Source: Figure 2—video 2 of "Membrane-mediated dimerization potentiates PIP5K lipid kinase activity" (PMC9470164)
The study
The authors use purified proteins and artificial supported lipid bilayers on glass, with no cells, to study how PIP5K, which makes the lipid PI(4,5)P2 from PI(4)P, binds to membranes and works there. They use single-molecule TIRF microscopy, which lights only a thin layer at the glass surface.

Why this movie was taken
It is one of two movies of 1 pM human PIP5KB labelled with the red dye Alexa647, the only fluorescent species. Here 50 nM unlabelled ('dark', invisible) PIP5KB is also present; the companion movie has none. Bright spots are labelled kinase on the membrane. The video caption gives the bilayer as 96% DOPC, 4% PI(4,5)P2, but the legend of the linked figure panel says 98% and 2%, so the exact composition is unsure. Single greyscale panel, seen from above; printed clock from 0.00 to 4.95 s, about 0.05 s per distinct frame (the file repeats frames). Scale bar 2 µm.

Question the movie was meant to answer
How do individual labelled kinase molecules behave on the membrane, in how long they stay and how they move, when unlabelled kinase is present?

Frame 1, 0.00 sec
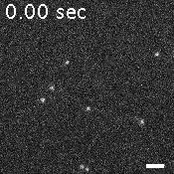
PIP5K is a peripheral membrane enzyme that moves between solution and the bilayer, where it phosphorylates PI(4)P to make PI(4,5)P2. It also binds its own product, so PI(4,5)P2 helps hold it on the membrane. The fluid bilayer here is mostly neutral DOPC with a few percent PI(4,5)P2 and no listed PI(4)P, so the movie tests binding and diffusion rather than catalysis.

In this frame, about eight labelled kinases are already docked, well scattered over roughly 19 by 19 µm. Freely dissolved kinase moves too fast to form a compact spot, so each spot probably marks one membrane-bound molecule. The two neighbours at the lower edge sit about 0.6 µm apart, much too far to be touching.

These sparse spots are only tracers. With 50 nM dark kinase against 1 pM labelled, nearly all the PIP5K on this membrane is unseen, and a labelled molecule's likeliest partner is a dark one. PIP5K homologues are known to dimerize. Pairing could add lipid contacts, which would lengthen dwell and slow diffusion, whereas competition for PI(4,5)P2 could shorten dwell. One frame cannot decide between these; the coming frames will show how long spots persist and how far they wander, though bleaching can also end a spot.

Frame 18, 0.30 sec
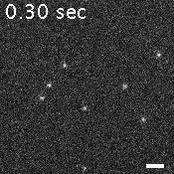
Most labelled PIP5K stays bound and diffuses slowly in the bilayer. Six well-separated kinases persist for the full 0.30 s, yet end only about 0.2 to 0.5 µm from where they began. Their different directions argue for individual random walks rather than stage drift. Those steps suggest roughly 0.1 µm²/s, a crude estimate from few molecules. Single lipids in fluid supported bilayers usually diffuse at 1 µm²/s or more, so each kinase is probably held by several lipid contacts, perhaps as a dimer with a dark partner; only the companion movie can test the dark kinase's role.

Binding from solution also continues: one kinase lands in the open membrane between 0.15 and 0.20 s and then barely moves.

The two lower-edge neighbours converge until only one spot is resolved. It is no brighter than before, so one molecule may have left or bleached; overlap below the optical limit is also possible, and dimerization is not shown.

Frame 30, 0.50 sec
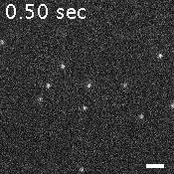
PIP5K keeps arriving on the membrane while none of the molecules already there is seen to leave. A labelled kinase docks near the middle of the field, faint at 0.40 s and at full brightness by 0.45 s, as expected if it landed partway through an exposure. It lies more than 2 µm from any visible neighbour, far beyond what slow diffusion covers in 0.05 s, so it probably came from solution, although a blinking dye turning back on would look similar. The two kinases that appear at opposite edges by 0.45 s could have landed or diffused in.

All eight kinases present at 0.30 s persist, moving only about 0.05 to 0.4 µm in 0.2 s, which again suggests roughly 0.1 µm²/s. Dwell is therefore long compared with 0.2 s, but unbinding is still too rare to time.

The lower-edge spot stays single and no brighter, modestly favouring loss or bleaching of one neighbour over chance overlap.

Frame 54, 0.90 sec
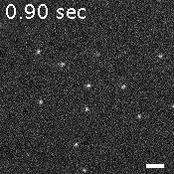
PIP5K is now turning over on the membrane, with labelled molecules both arriving and disappearing. Of the eleven kinases present at 0.50 s, nine persist. One that was already bound at 0.30 s disappears between 0.60 and 0.70 s, about 1.5 µm from its nearest neighbour and so too far to have merged with it. It unbound or its dye bleached. The kinase at the left edge also disappears, but may have diffused out of view.

Another kinase lands near the lower edge, faint at 0.60 s and still there at 0.90 s. A briefer visitor near the left edge is seen only at 0.75 and 0.80 s. The kinase now nearby lies about 3 µm from it, too far for slow diffusion, so is probably a fresh arrival. Brief visits might reflect fewer lipid contacts or no dark partner, but blinking could mimic them.

The persisting kinases move only 0.04 to 0.35 µm in 0.4 s, nearer 0.03 µm²/s than my earlier 0.1, though the sample remains small.

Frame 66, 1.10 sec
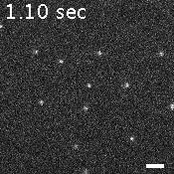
PIP5K continues to exchange with the membrane one molecule at a time while most bound kinases hold on: of twelve labelled molecules at 0.90 s, eleven are still there at 1.10 s. The twelfth, in the lower right part of the field, is barely detectable at 1.00 s and gone by 1.05 s, as expected if it unbound or bleached partway through an exposure.

Another kinase appears faintly at 1.05 s, about 2.5 µm away, and is bright by 1.10 s. Slow diffusion cannot cover that gap in 0.05 s, so it is probably a new arrival. The upper-middle kinase likewise goes from faint at 0.90 s to full brightness at 0.95 s, and stays. A visitor near the left edge is visible only at 0.95 s and faintly at 1.00 s, so very short visits recur alongside long ones, hinting at weakly and firmly held states, though blinking remains possible.

The persisting kinases move about 0.1 to 0.4 µm, giving roughly 0.08 µm²/s, so my previous 0.03 was probably low.

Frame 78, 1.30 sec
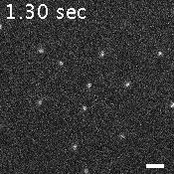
Labelled PIP5K binding and loss pause here: twelve of the thirteen visible kinases are followed throughout. Most move only about 0.02 to 0.3 µm in 0.2 s, one near the upper left about 0.5 µm, so their spread still suggests roughly 0.06 µm²/s and dwell well beyond 0.2 s.

The exception is the kinase that landed in the lower right at about 1.05 s. It stays nearly still until 1.25 s, then at 1.30 s a dimmer, elongated spot lies about 1 µm away and the original position is empty. Slow diffusion predicts only about 0.1 µm in that 0.05 s. The kinase may have lost lipid contacts or a dark partner and become mobile, or briefly detached and rebound nearby; motion during the exposure would dim and stretch its image. Alternatively, it left or bleached just as another landed. A single jump cannot decide, but continued fast wandering would favour a more loosely held state.

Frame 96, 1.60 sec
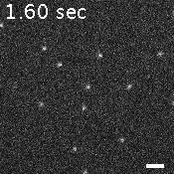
PIP5K holds steady on the membrane, with no clear arrival or loss among the interior molecules. All thirteen labelled kinases seen at 1.30 s can be matched at 1.60 s, although the one at the right edge is partly out of view. That is nearly 4 molecule-seconds without a clear loss, so apart from the brief visitors, dwell is probably on the scale of seconds. Bleaching can only make it look shorter.

The lower-right kinase becomes compact and brighter by 1.35 s, then moves only about 0.4 µm by 1.60 s, so the continued fast wandering expected of a loosely held state does not appear. Its faintness at 1.30 s now fits better with landing partway through an exposure, either as a fresh molecule or by rebinding after a short hop.

The others move about 0.05 to 0.5 µm, again near 0.06 µm²/s. Such uniformly slow motion fits multiple lipid contacts, perhaps through dimers with dark kinase, but this movie alone cannot show pairing.

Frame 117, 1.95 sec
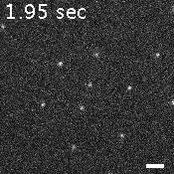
PIP5K now loses its first clearly trackable molecule since about 1.0 s. The upper-left labelled kinase, bound since at least 1.30 s, is still visible at 1.85 s and gone at 1.95 s. Its nearest neighbour is about 2.5 µm away and barely moves, so merging is unlikely; the kinase unbound or its dye bleached. One such loss in roughly 7 molecule-seconds since 1.30 s still fits a dwell of seconds, though a single event sets only a crude limit. The lower-edge kinase also disappears by 1.70 s, but may simply have diffused out of view.

The other kinases stay bound, most moving 0.1 to 0.5 µm in 0.35 s, again near 0.06 µm²/s. The upper-middle one is nearly still until 1.85 s, then is dimmer and about 0.5 µm away at 1.95 s, an unusually long step for such slow diffusion. It may have briefly lost some lipid contacts or a dark partner; whether it keeps moving fast or slows again will help tell.

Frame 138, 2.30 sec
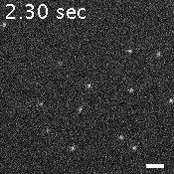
PIP5K turns over again around a stable bound population. The upper-middle kinase does not keep moving after its step: it stays nearly still from 1.95 to 2.10 s, then dims and its site empties. A smeared spot follows about 1.7 µm away at 2.15 s, and another about 2.8 µm from that by 2.25 s, barely moving by 2.30 s. One diffusing molecule would need more than 10 µm²/s, faster than typical bilayer lipids. Loss or bleaching, a brief visitor and a fresh landing are therefore more likely, although hops through solution by one kinase remain possible.

Another kinase lands in the lower right by 2.00 s, about 1.8 µm from its neighbour, and stays 0.3 s. A fainter one may be landing lower left at 2.30 s. The upper-right edge kinase disappears, perhaps out of view.

Ten other kinases persist, moving up to about 0.3 µm in 0.35 s, roughly 0.03 µm²/s. Bound PIP5K therefore stays slow while others exchange; dark kinase's contribution remains untested.

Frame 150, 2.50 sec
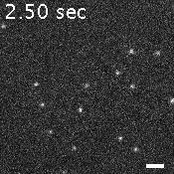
Labelled PIP5K is landing faster than it leaves over this short window. Two kinases appear together at 2.35 s, one in the upper right part of the field and one on the left, each over 2 µm from any neighbour that could have supplied it by slow diffusion. Both stay through 2.50 s, shifting no more than about 0.3 µm, so they were slow from their first frames. If dark partners create the slow state, pairing was already complete or very quick; several lipid contacts alone would look the same. The faint kinase lower left brightens and persists, supporting the landing suspected at 2.30 s.

The one loss is a long-held molecule. The remaining upper-left kinase, bound since 0.00 s, fades at 2.30 s and is gone at 2.35 s, about 4 µm from its nearest neighbour, so it unbound or bleached after at least 2.3 s. It moved only about 0.2 µm in its last 0.2 s, with no sign of first loosening into a faster state.

The other twelve kinases present at 2.30 s all remain. They move up to about 0.4 µm, again near 0.06 µm²/s. One loss in about 2.5 molecule-seconds still fits a dwell of seconds.

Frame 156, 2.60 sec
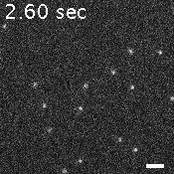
PIP5K mostly holds its place, with fourteen of fifteen labelled kinases persisting. Most shift about 0.05 to 0.3 µm in 0.1 s and one in the upper right about 0.5 µm, still roughly 0.1 µm²/s, with localization error inflating so short a measurement. The lower-left kinase that landed around 2.30 s is among those that stay.

The exception is the kinase in the lower part of the field, just left of the midline, bound since about 0.60 s. It moves only about 0.2 µm by 2.55 s, when it looks dim; at 2.60 s its site is empty and a compact spot lies about 1.4 µm away. Diffusion in the bilayer would need nearly 10 µm²/s, so after a 2 s stay an independent loss and landing is possible, but landings are sparse: at about five per second over the whole field, one this close in one frame should occur by chance well under 1% of the time. As this resembles the events at 1.30 and 2.15 s, I probably gave hops too little weight: a kinase may detach, cross solution in milliseconds and rebind nearby. A brief, loosely held sliding phase could look similar, and three events prove neither.

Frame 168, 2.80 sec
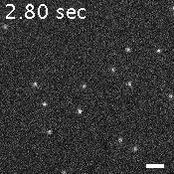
PIP5K mostly stays bound, with fourteen of fifteen labelled kinases persisting and one lost. The lost one appears to be the compact spot that replaced the long-held lower kinase at 2.60 s: it is barely detectable at 2.65 s and gone by 2.70 s. No new interior spot appears, so there is no sign of another nearby rebinding. If this molecule had hopped, it regained the membrane only briefly, perhaps without enough lipid contacts or a dark partner. A separate short-lived visitor fits just as well, so this end weakens my case for a hop, and bleaching remains possible.

The survivors move about 0.05 to 0.5 µm in 0.2 s, roughly 0.08 µm²/s, matching the slow state seen before. Five neighbours in the upper right all shift broadly the same way, but two kinases farther left move the opposite way, which rules out simple stage drift; chance is the simplest reading for so few molecules. A kinase at the upper-right edge probably diffused into view.

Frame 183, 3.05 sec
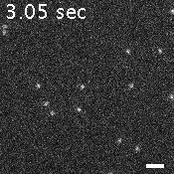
PIP5K loses two bound molecules here, both recent arrivals, while the other interior kinases stay slow. The upper-middle kinase, which landed at 2.35 s, dims at 2.85 s and is gone by 2.90 s, a stay of about 0.5 s. It had no neighbour within 2 µm to merge with, so it unbound or bleached.

The lower-left kinase that landed at 2.30 s dims from 2.95 s and is barely detectable at 3.00 s, about 0.7 s after landing; at 3.05 s a spot appears about 2 µm away. Bilayer diffusion would need roughly 20 µm²/s, so this is either a hop through solution or an unrelated landing. Chance predicts about 1% for any one loss, but I have now examined many losses, so a hop remains only suggestive.

A second kinase appears beside the left-edge one at 3.00 s. They stay resolved, about 0.6 µm apart, and it could have landed or diffused in.

Ten survivors move up to about 0.4 µm in 0.25 s, near 0.05 µm²/s. Remaining kinases are therefore still held in the same slow state. These two left within a second while others lasted over two, so stays vary widely even though all move slowly.

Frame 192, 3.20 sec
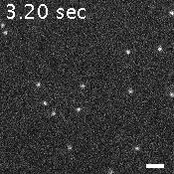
PIP5K exchanges one for one here. A labelled kinase in the lower right part of the field is still bound at 3.15 s and gone by 3.20 s, just over 2 µm from its nearest neighbour, so it unbound or its dye bleached. At 3.20 s another kinase is clear in empty membrane about 5.5 µm away and 4 µm from any other visible molecule. A hop that long in 0.05 s is unlikely even through solution, so this looks like an independent landing and a reminder that loss and arrival can coincide by chance.

The left-edge pair separates from about 0.5 to 0.9 µm between 3.10 and 3.20 s, so those two labelled kinases are not stably dimerized with each other, though either may have a dark partner.

Most others move under 0.25 µm in 0.15 s, roughly 0.03 µm²/s. One kinase right of centre steps about 0.6 µm between 3.05 and 3.10 s, then slows, much like the step at 1.95 s. It may briefly lose some lipid contacts, but rare large random steps also occur.

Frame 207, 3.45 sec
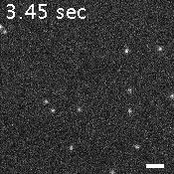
PIP5K loses two bound molecules at once here. The labelled kinases at left of centre and mid-field are both visible at 3.40 s and gone at 3.45 s. They were about 5 µm apart and each was over 2 µm from any other visible kinase, so neither merged; they unbound or bleached independently. With the earlier losses, this makes five interior ones since 2.80 s in roughly 8 molecule-seconds. Apparent dwell is therefore probably nearer 1 to 2 s, and bleaching means real residence could be longer.

A new kinase lands right of centre, faint at 3.40 s and brighter at 3.45 s. It appears while both lost molecules are still bound, so it is not a hop by either.

The 3.20 s arrival stays bound. Survivors move only about 0.05 to 0.35 µm in 0.25 s, near 0.03 µm²/s, so molecules around those that leave remain firmly held. The left-edge pair drifts back to about 0.7 µm apart without merging. The upper-right edge kinase disappears, perhaps out of view.

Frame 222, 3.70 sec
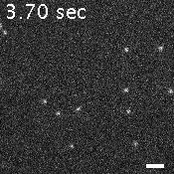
PIP5K holds on to the membrane here, with no clear interior arrival or loss: ten labelled kinases away from the left and lower borders are followed throughout. That adds about 2.5 molecule-seconds without a loss, so the cluster of losses since 2.80 s was probably chance, and apparent dwell sits nearer 2 s. The lower-edge kinase disappears by 3.55 s but may have drifted out of view.

The kinase that landed right of centre at about 3.40 s stays; it dims at 3.55 to 3.60 s and recovers in place by 3.65 s. The older kinase about 2.3 µm above it does the same, faint at 3.45 s and fully bright at 3.50 s. Dimming alone therefore does not mark departure, and my earlier readings of faint spots as partial-exposure landings or losses deserve less weight.

Most kinases move about 0.1 to 0.4 µm in 0.25 s. One left of centre travels about 0.65 µm in successive small steps, widening its gap to a neighbour from 1.2 to 2 µm. The average is near 0.1 µm²/s, so it fits an ordinary random walk in the slow state.

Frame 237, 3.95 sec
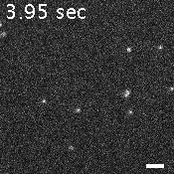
PIP5K loses two bound molecules and gains one. A labelled kinase left of centre is last seen at 3.80 s, and one at lower right at 3.85 s. Both were over 2 µm from other visible kinases, so they unbound or bleached rather than merged. With none lost in the preceding 0.25 s, that makes two in about 5 molecule-seconds, supporting an apparent dwell near 2 s.

Another kinase appears at 3.80 s only about 0.6 µm from the right-of-centre one, before either loss, so it probably landed from solution. With so many landings observed, one this close to a labelled molecule is unremarkable. The two approach to about 0.4 µm by 3.95 s, brighter together but still two peaks. That is far beyond protein contact, so it is not evidence of dimerization; staying and moving together would be more telling.

The eight other interior kinases move about 0.1 to 0.3 µm, near 0.04 µm²/s, still in the slow state.

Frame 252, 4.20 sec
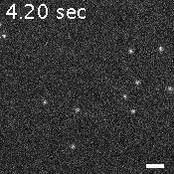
PIP5K keeps its other interior molecules slow and bound while the close pair right of centre breaks up. The two labelled kinases almost overlap at 4.05 s and are still one bright, elongated signal at 4.10 s. By 4.15 s a single dimmer kinase remains in place, and another appears about 2 µm away. Overlap below the optical limit does not show dimerization, and any contact between them was short-lived.

A bilayer diffuser would need about 20 µm²/s to cover that gap, so one partner probably unbound or bleached as another landed, or it hopped through solution and rebound. Chance predicts such a coincidence for about 1% of losses, yet several have now occurred. Even allowing for my searching for them, this modestly strengthens the case for hops, without proving identity.

Both kinases barely move by 4.20 s. The one left behind stays as slow as before, so its labelled neighbour was not what held it. The eight other interior kinases shift about 0.1 to 0.3 µm, near 0.05 µm²/s.

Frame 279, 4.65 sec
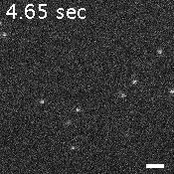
PIP5K loses two bound molecules here, with only one possible replacement. The upper-right kinase, already dim at 4.50 s, is gone at 4.55 s, over 3 µm from its nearest neighbour. The lowest of the three right-of-centre kinases is visible at 4.55 s and gone by 4.65 s, nearly 2 µm from another. Neither merged; each unbound or bleached. No new spot appears near either site, so hopping back is not the usual end of a stay.

A faint spot at 4.65 s, below mid-field and about 7 µm from the second loss, may be an independent landing.

Two losses in roughly 4 molecule-seconds again suggest an apparent dwell near 2 s. At about five landings per second, that predicts around ten bound kinases, so the fall from about fifteen to eight or nine could be ordinary fluctuation rather than weakening binding. The seven clear interior survivors move about 0.1 to 0.4 µm, near 0.05 µm²/s, still in the slow state.

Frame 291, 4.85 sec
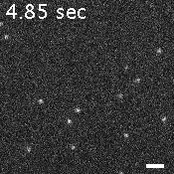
PIP5K rebounds on the membrane through landings, with no interior losses. The faint kinase seen below mid-field at 4.65 s brightens by 4.70 s and stays, supporting a true arrival. Three more labelled kinases dock and persist: one at lower right by 4.70 s, then one near the right side and one at lower left by 4.75 s. The right-edge kinase vanishes by 4.70 s, perhaps out of view; the nearby arrival is about 3 µm from it and visible only a frame later, so it is probably unrelated. A faint spot at upper right at 4.85 s may be another landing.

Clear interior molecules rise to about eleven, supporting fluctuation rather than weakening binding as the cause of the earlier fall. Three firm new landings in 0.2 s exceed the one expected at five per second, but such bursts occur by chance.

The older kinases move about 0.05 to 0.4 µm, near 0.07 µm²/s, and the newcomers are similarly slow from the start. Any stabilizing lipid contacts or dark partners are therefore in place within about a frame.

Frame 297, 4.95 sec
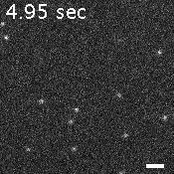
PIP5K loses two bound molecules as the movie ends. The faint upper-right kinase seen at 4.85 s is still in place at 4.90 s, supporting a brief landing, but is gone at 4.95 s. The longer-held kinase about 1.8 µm away disappears in the same frame. Neither had a neighbour close enough to merge with, and no clear spot replaces either, so each probably unbound, bleached or blinked off; with no later frames, blinking cannot be excluded.

The other interior kinases move only about 0.05 to 0.2 µm in 0.1 s, near 0.05 µm²/s, the same slow state as at the start.

Over 5 s, most labelled PIP5K thus shows slow diffusion and stays of order a second or two, alongside visits of about 0.1 s. Several lipid contacts, probably strengthened by pairing with dark kinase, would explain the firm binding, but attributing it to dark kinase requires the companion movie. No labelled pair stayed together, and the hops remain unproven.

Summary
PIP5K binds PI(4,5)P2 reversibly, so labelled kinases dock from solution, diffuse in the fluid bilayer and leave, while unseen dark kinase shares the membrane. About eight were bound at 0.00 s, thirteen at 1.30 s, fifteen at 2.60 s, eight or nine by 4.65 s and about eleven by 4.95 s. This looks like fluctuating exchange, with roughly five landings per second over the field.

Bound kinases moved slowly throughout, near 0.06 µm²/s, well below typical bilayer lipids. Newcomers were slow from their first frames (2.35 and 4.75 s).

Losses were sparse early, then came in runs (2.85–3.45 and 4.55–4.95 s) separated by quiet spells. Each could be unbinding or bleaching. Labelled pairs met (3.00–3.45 and 3.80–4.15 s) but none stayed together; this cannot report on dark partners.

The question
With dark kinase present, most labelled PIP5K stays bound while diffusing slowly. Away from the borders, 24 losses in about 47 molecule-seconds give an apparent dwell near 2 s; bleaching makes true residence longer. Three kinases, at upper right, at left and just below mid-field, last from 0.00 to 4.95 s, with net shifts of about 0.3, 0.2 and 1.3 µm. Others visited for about 0.1 s (0.75–0.80, 2.60–2.65 s).

The companion movie without dark kinase behaves differently. Measured the same way, its kinases diffuse at about 0.25 µm²/s and stay about 0.4 s, with roughly thirteen landings per second. So with dark kinase, labelled molecules move about four times more slowly and stay about five times longer. Faster bleaching alone would not explain the short companion stays, because it would not also speed diffusion. Pairing on the membrane is the likeliest cause, but these are single fields, and neither movie shows a dark partner directly.

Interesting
1. How crowded is the membrane? If dark and labelled PIP5K bind alike, eleven labelled molecules at the stated 50,000:1 ratio imply about 1,500 kinases per µm². But the association rate published for 2% PI(4,5)P2 (PMC11405805) predicts under 0.1 landing per second here at 1 pM, far below the five seen, and with a 2 s dwell gives nearer 20 dark kinases per µm². PIP5K is reported to dimerize above about 100 per µm² (PMC11405805), so the gap matters. Low confidence in either figure. Test: measure density directly and titrate dark kinase while tracking dwell and diffusion.

2. Five of 20 fully observed stays away from the borders lasted 0.1 s or less, more than the one expected from a single 2 s dwell, suggesting weakly and firmly held states, perhaps monomers and dimers. Reported models have only one kinase domain of a dimer engaging the membrane (PMC11405805), so a partner may help by rebinding rather than by doubling lipid contacts. Fairly sure of the mixture, unsure of its cause; blinking could mimic brief visits. Test: fit thousands of dwell times and use dimer-interface mutants.

3. Hops through solution now look likely. Five of 24 losses (1.30, 2.15, 2.60, 3.05, 4.15 s) were followed in the next frame by a spot within about 2 µm, where shifting the landing times predicts about 0.4; the companion shows a similar excess, eleven against about three. Moderate confidence, since the distance was chosen after seeing the events and a brief fast-sliding state could look alike. Test: image faster and add flow to bias rebinding downstream.

4. Landings were less frequent with dark kinase, about five against thirteen per second, although more molecules were bound. Dark kinase may occupy PI(4,5)P2, or the two preparations may differ. Low confidence. Test: repeat both conditions on one bilayer.

